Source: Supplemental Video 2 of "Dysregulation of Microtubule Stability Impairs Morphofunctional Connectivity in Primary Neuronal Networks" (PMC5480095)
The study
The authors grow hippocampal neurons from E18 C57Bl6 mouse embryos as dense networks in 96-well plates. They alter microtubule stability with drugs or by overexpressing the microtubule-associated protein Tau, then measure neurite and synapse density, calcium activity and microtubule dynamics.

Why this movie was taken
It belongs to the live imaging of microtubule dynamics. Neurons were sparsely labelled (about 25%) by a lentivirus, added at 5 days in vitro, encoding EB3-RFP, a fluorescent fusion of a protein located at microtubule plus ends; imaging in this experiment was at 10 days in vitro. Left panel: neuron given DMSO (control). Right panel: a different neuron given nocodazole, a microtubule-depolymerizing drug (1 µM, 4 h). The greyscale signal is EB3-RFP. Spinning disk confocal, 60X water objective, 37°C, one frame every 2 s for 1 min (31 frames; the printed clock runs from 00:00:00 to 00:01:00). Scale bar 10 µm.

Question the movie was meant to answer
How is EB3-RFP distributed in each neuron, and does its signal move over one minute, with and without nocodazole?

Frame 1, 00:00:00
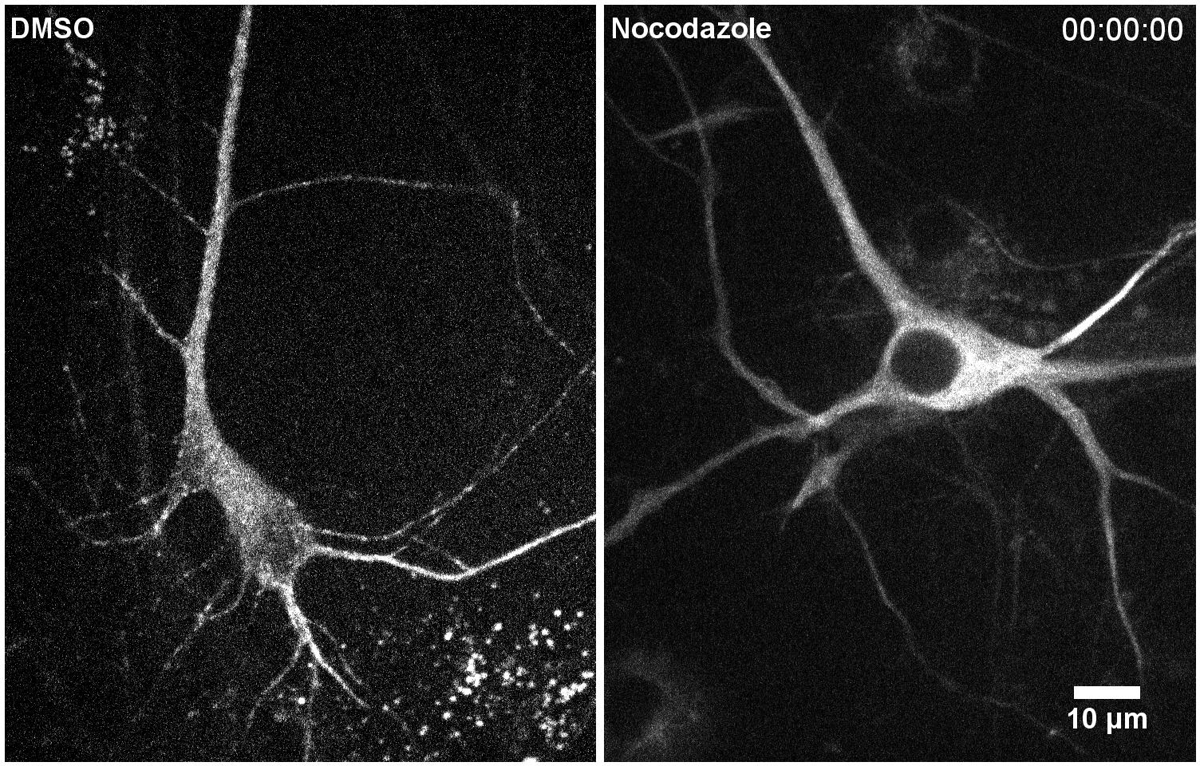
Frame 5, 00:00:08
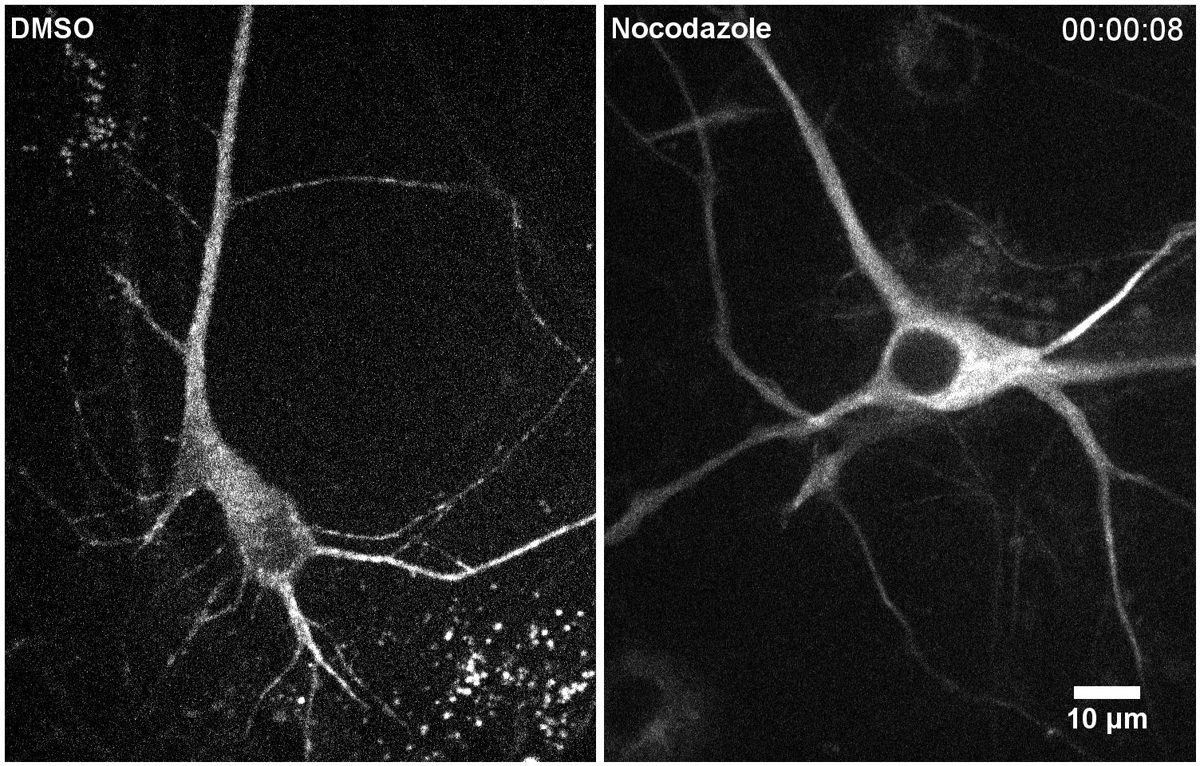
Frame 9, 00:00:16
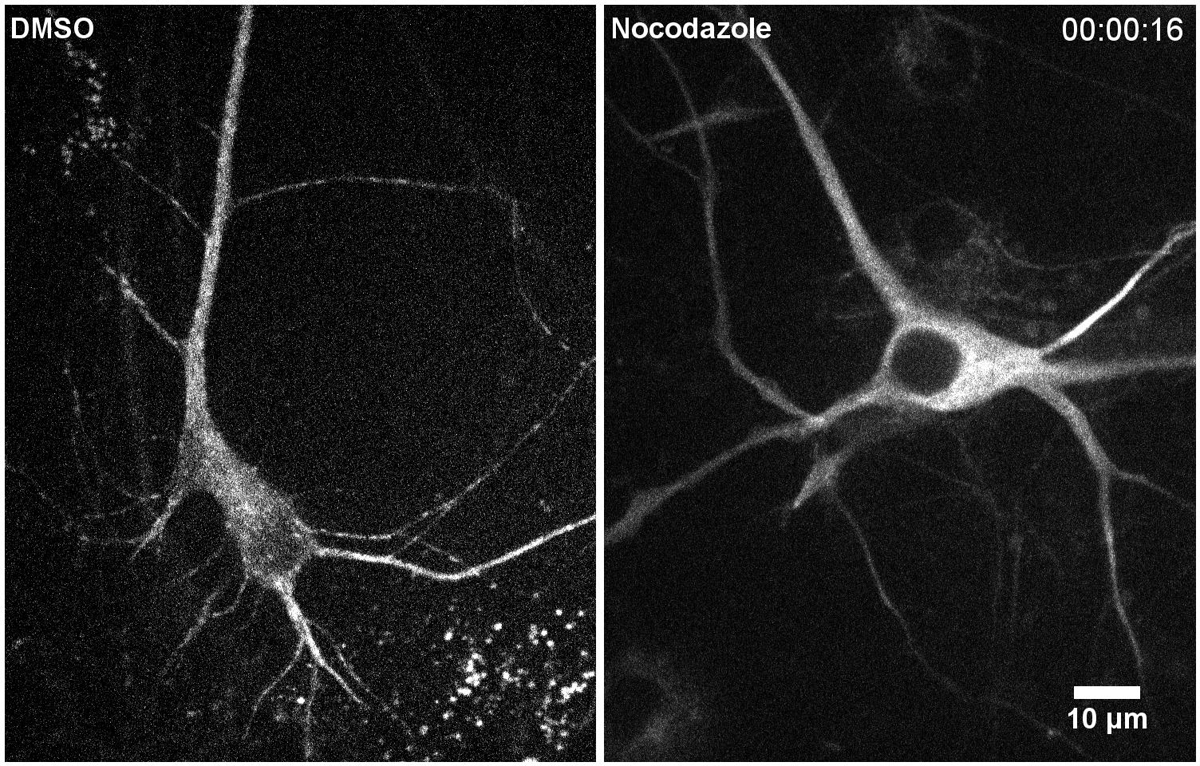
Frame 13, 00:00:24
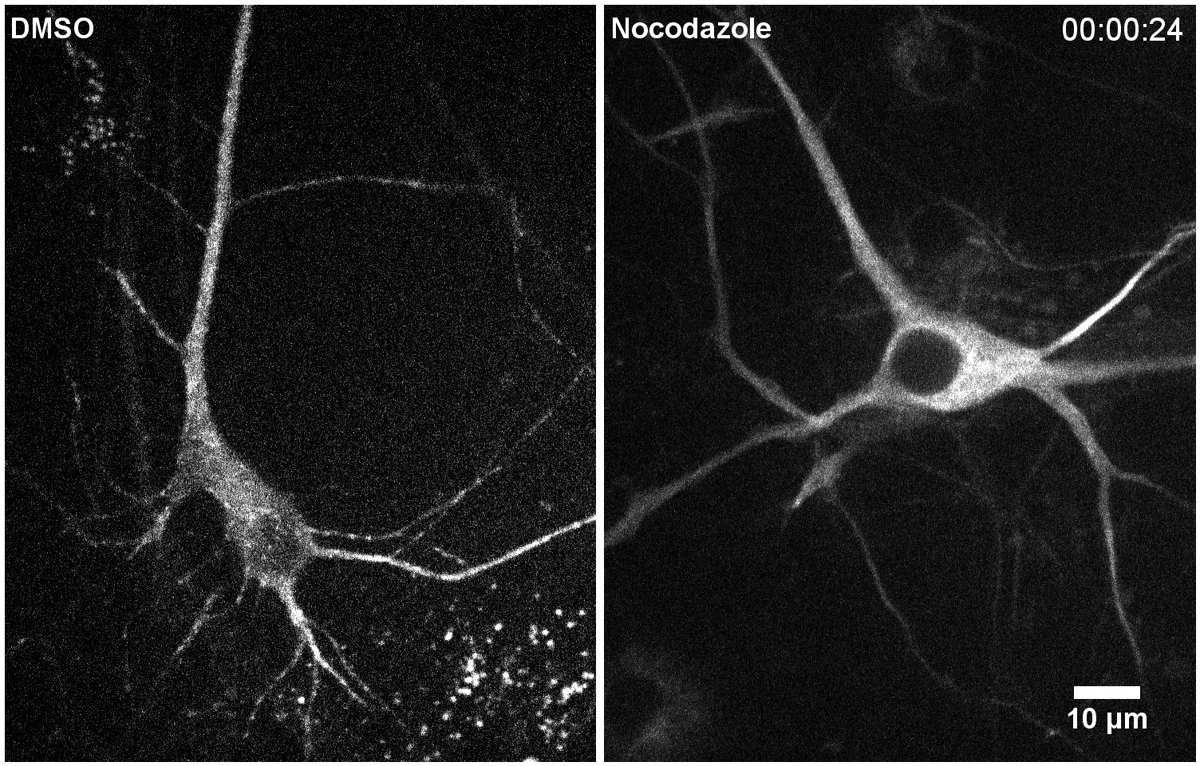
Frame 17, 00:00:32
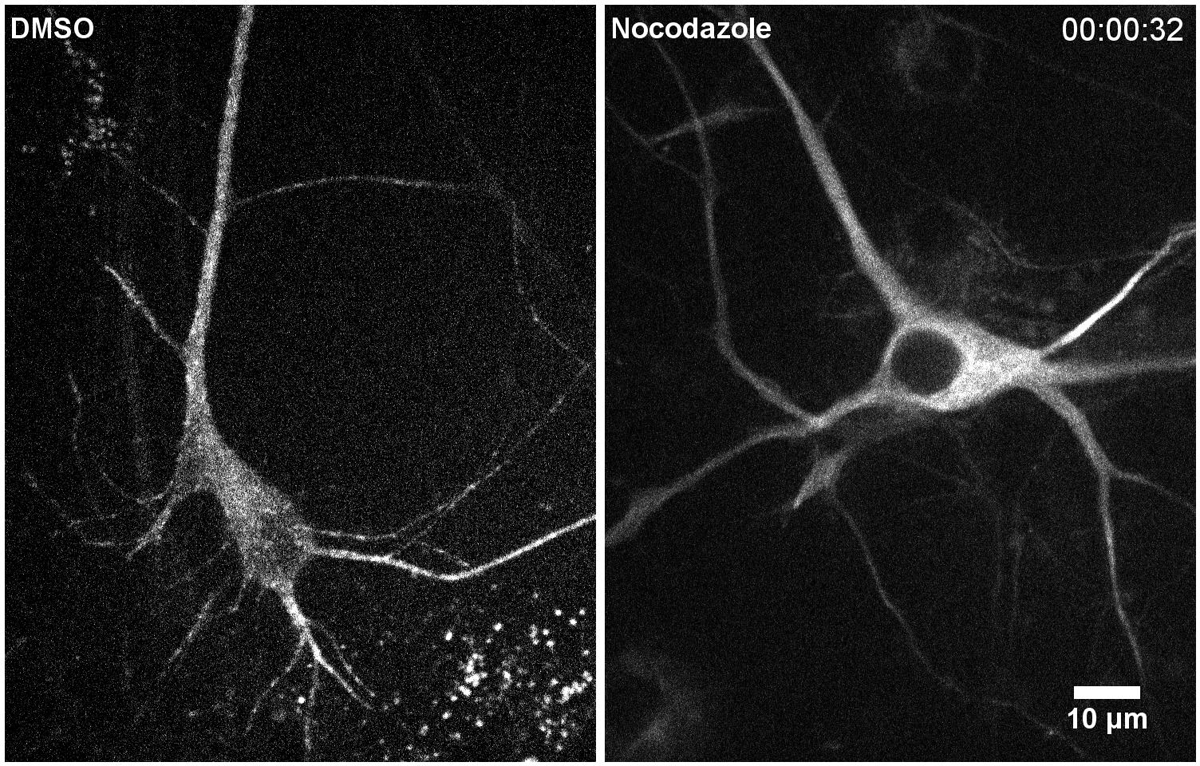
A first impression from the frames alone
One proximal process keeps strong EB3-RFP under nocodazole but loses visible comet traffic. Seen: each neuron has a process much brighter than its similarly thin neighbours, with steady overall brightness for 60 s. Only the control's carries outward streaks (about 0.15 µm/s) over that background. Established: EB3 can accumulate along axon initial segment microtubules, apart from its tip binding, and this region has drug-resistant microtubules. Inference: two EB3 pools may coexist, a growth-dependent tip pool that nocodazole removes and a lattice or scaffold-held pool that survives 4 h. The alternatives are soluble EB3 in a thicker volume, or comets hidden because the treated process is near display saturation.

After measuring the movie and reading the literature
Bright axon-like EB3 band persists under nocodazole
In the single neuron filmed after a microtubule-dissolving drug had stopped all visible microtubule growth, one thin process still held a dense band of the microtubule protein EB3, possibly because EB3 is held at the start of the axon, a place where it is known to gather.

The deciding tests (ankyrin-G stain, fill ratio, FRAP, before/after drug, raw data) cannot be run on this movie, and there is 1 treated and 1 control neuron. Everything below is limited to those two cells.

EB3 normally rides growing microtubule ends as comets. The question is whether, when nocodazole stops growth, some EB3 stays concentrated in one proximal process.

The comet half is solid but not specific. In the control, 6 of 6 traced processes, bright or dim, carry outward streaks (ratio 2.75-5.71); in the treated neuron 0 of 6 clearly do (0.91-1.15). The paper already reports that comets vanish.

The brightness half holds in the treated cell only. There, 1 of 6 processes, about 1 µm wide, is dim for 2 µm, plateaus from about 4 to 18 µm, then fades. It outshines the soma over 82% of its first 18 µm; the other five never do. The band ends before the process crosses or splits, so overlap does not explain it. Its plateau is clipped (63% of core pixels at 245 or more), so its true height and steadiness are unknown; its unclipped distal part fades to 0.84 like the rest of the cell.

Three measurements count against the reading. In the control, two processes are equally bright, and three of six outshine their soma, including the thick apical one, so that test alone does not identify a retained pool. The treated bright process is also in sharper focus than its neighbours. And the control process shows no distal end within 43 µm.

Could clipping hide comets? Control streaks multiplied into the treated process and clipped at 255 were recovered at half contrast over its full length (at least 1.59 against 1.15 observed). At quarter contrast, and in some short distal stretches, they could be missed.

Best explanation, about 50%: an axon initial segment holding EB3 along bundled microtubules or through ankyrin-G. That location for EBs is reviewed knowledge, TRIM46 protects proximal axonal microtubules from nocodazole, and the paper's Figure 4D shows some acetylated bundles remaining after the same treatment. Identity, binding mode and 'survival' are inferred. Rivals are focus or volume (25%) and overexpressed EB3 on another stable bundle (20%).

A drug-free-looking neuron in Figure 6A has a similar process, uncommented. What is left as new is one unmarked example of a known EB3 pool after nocodazole; the primary papers most likely to contain that test were unavailable.

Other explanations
1. Focus or volume effect with diffuse EB3 (about 25%). For: R1 has the sharpest edges of the treated processes and 3 of 6 control processes also outshine their soma; the authors call the treated cell diffuse. Against: 0 of 5 other treated processes outshine the soma, although the soma is bright (median 209 smoothed); abrupt rise 2-4 µm out. A process rising into focus could still give that rise.
2. Overexpressed EB3 on a surviving stable bundle that is not an AIS (about 20%). For: L2 is as bright as L1; acetylated bundles survive. Against: band shape with two ends. 
3. Overlap of two processes (under 5%). For: processes cross or split near the far end. Against: the band fades before the split and integrated signal already falls from 400 to 285 upstream.
4. Comets fully hidden by saturation (under 5%). For: 63% of core pixels >=245. Against: half-contrast injections recovered over the full length; 5 unsaturated treated processes also lack streaks. Faint comets at quarter contrast or less remain possible.
Absolute levels are not compared between panels because scaling is unknown.

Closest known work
Nearest opened: PMC4967436, a review citing Nakata & Hirokawa 2003 and Leterrier 2011: EB proteins accumulate in the AIS and are thought stably bound along microtubule fascicles. Same: static EB pool in the proximal axon. Left as new: only that such a band is seen in one live neuron after 4 h nocodazole, with comets gone.
PMC6839619 (opened): ankyrin-G binds EBs and recruits TRIM46 bundles, which resist nocodazole; it follows tubulin, not EB3, in treated neurons in the passages read.
PMC12190637 (opened): review, EB1/EB3 bind ankyrin-G.
PMC13734103 (opened): EB1/EB3 on AIS lattice, EB1 enrichment needs ankyrin-G; no nocodazole passage returned.
PMC8639558 (opened): EB1-GFP protects AIS ankyrin-G after formin inhibition.
PMC4928318 (opened): GFP-EB3 comets with acetylated tau.
Leterrier 2011 (tried as PMC3102358) and Nakata 2011 (tried as PMC3160588) were not available; either may already contain the drug test.

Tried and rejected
Time-shuffled z scores as a comet test: R1 gave z of 6-13 from slow static drift without direction; replaced by outward/inward ratio. R1 steadiness: clipping. 'One bright process per neuron': fails in the control (2 of 6 equally bright). 'Brighter than soma means AIS': passes for 3 of 6 control processes, so not diagnostic alone. Overlap at the split: band ends before it. Full masking by saturation: rejected at half contrast over the full length, not at quarter contrast. Between-panel level comparison: scaling unknown. Video1 as control: no EB3.

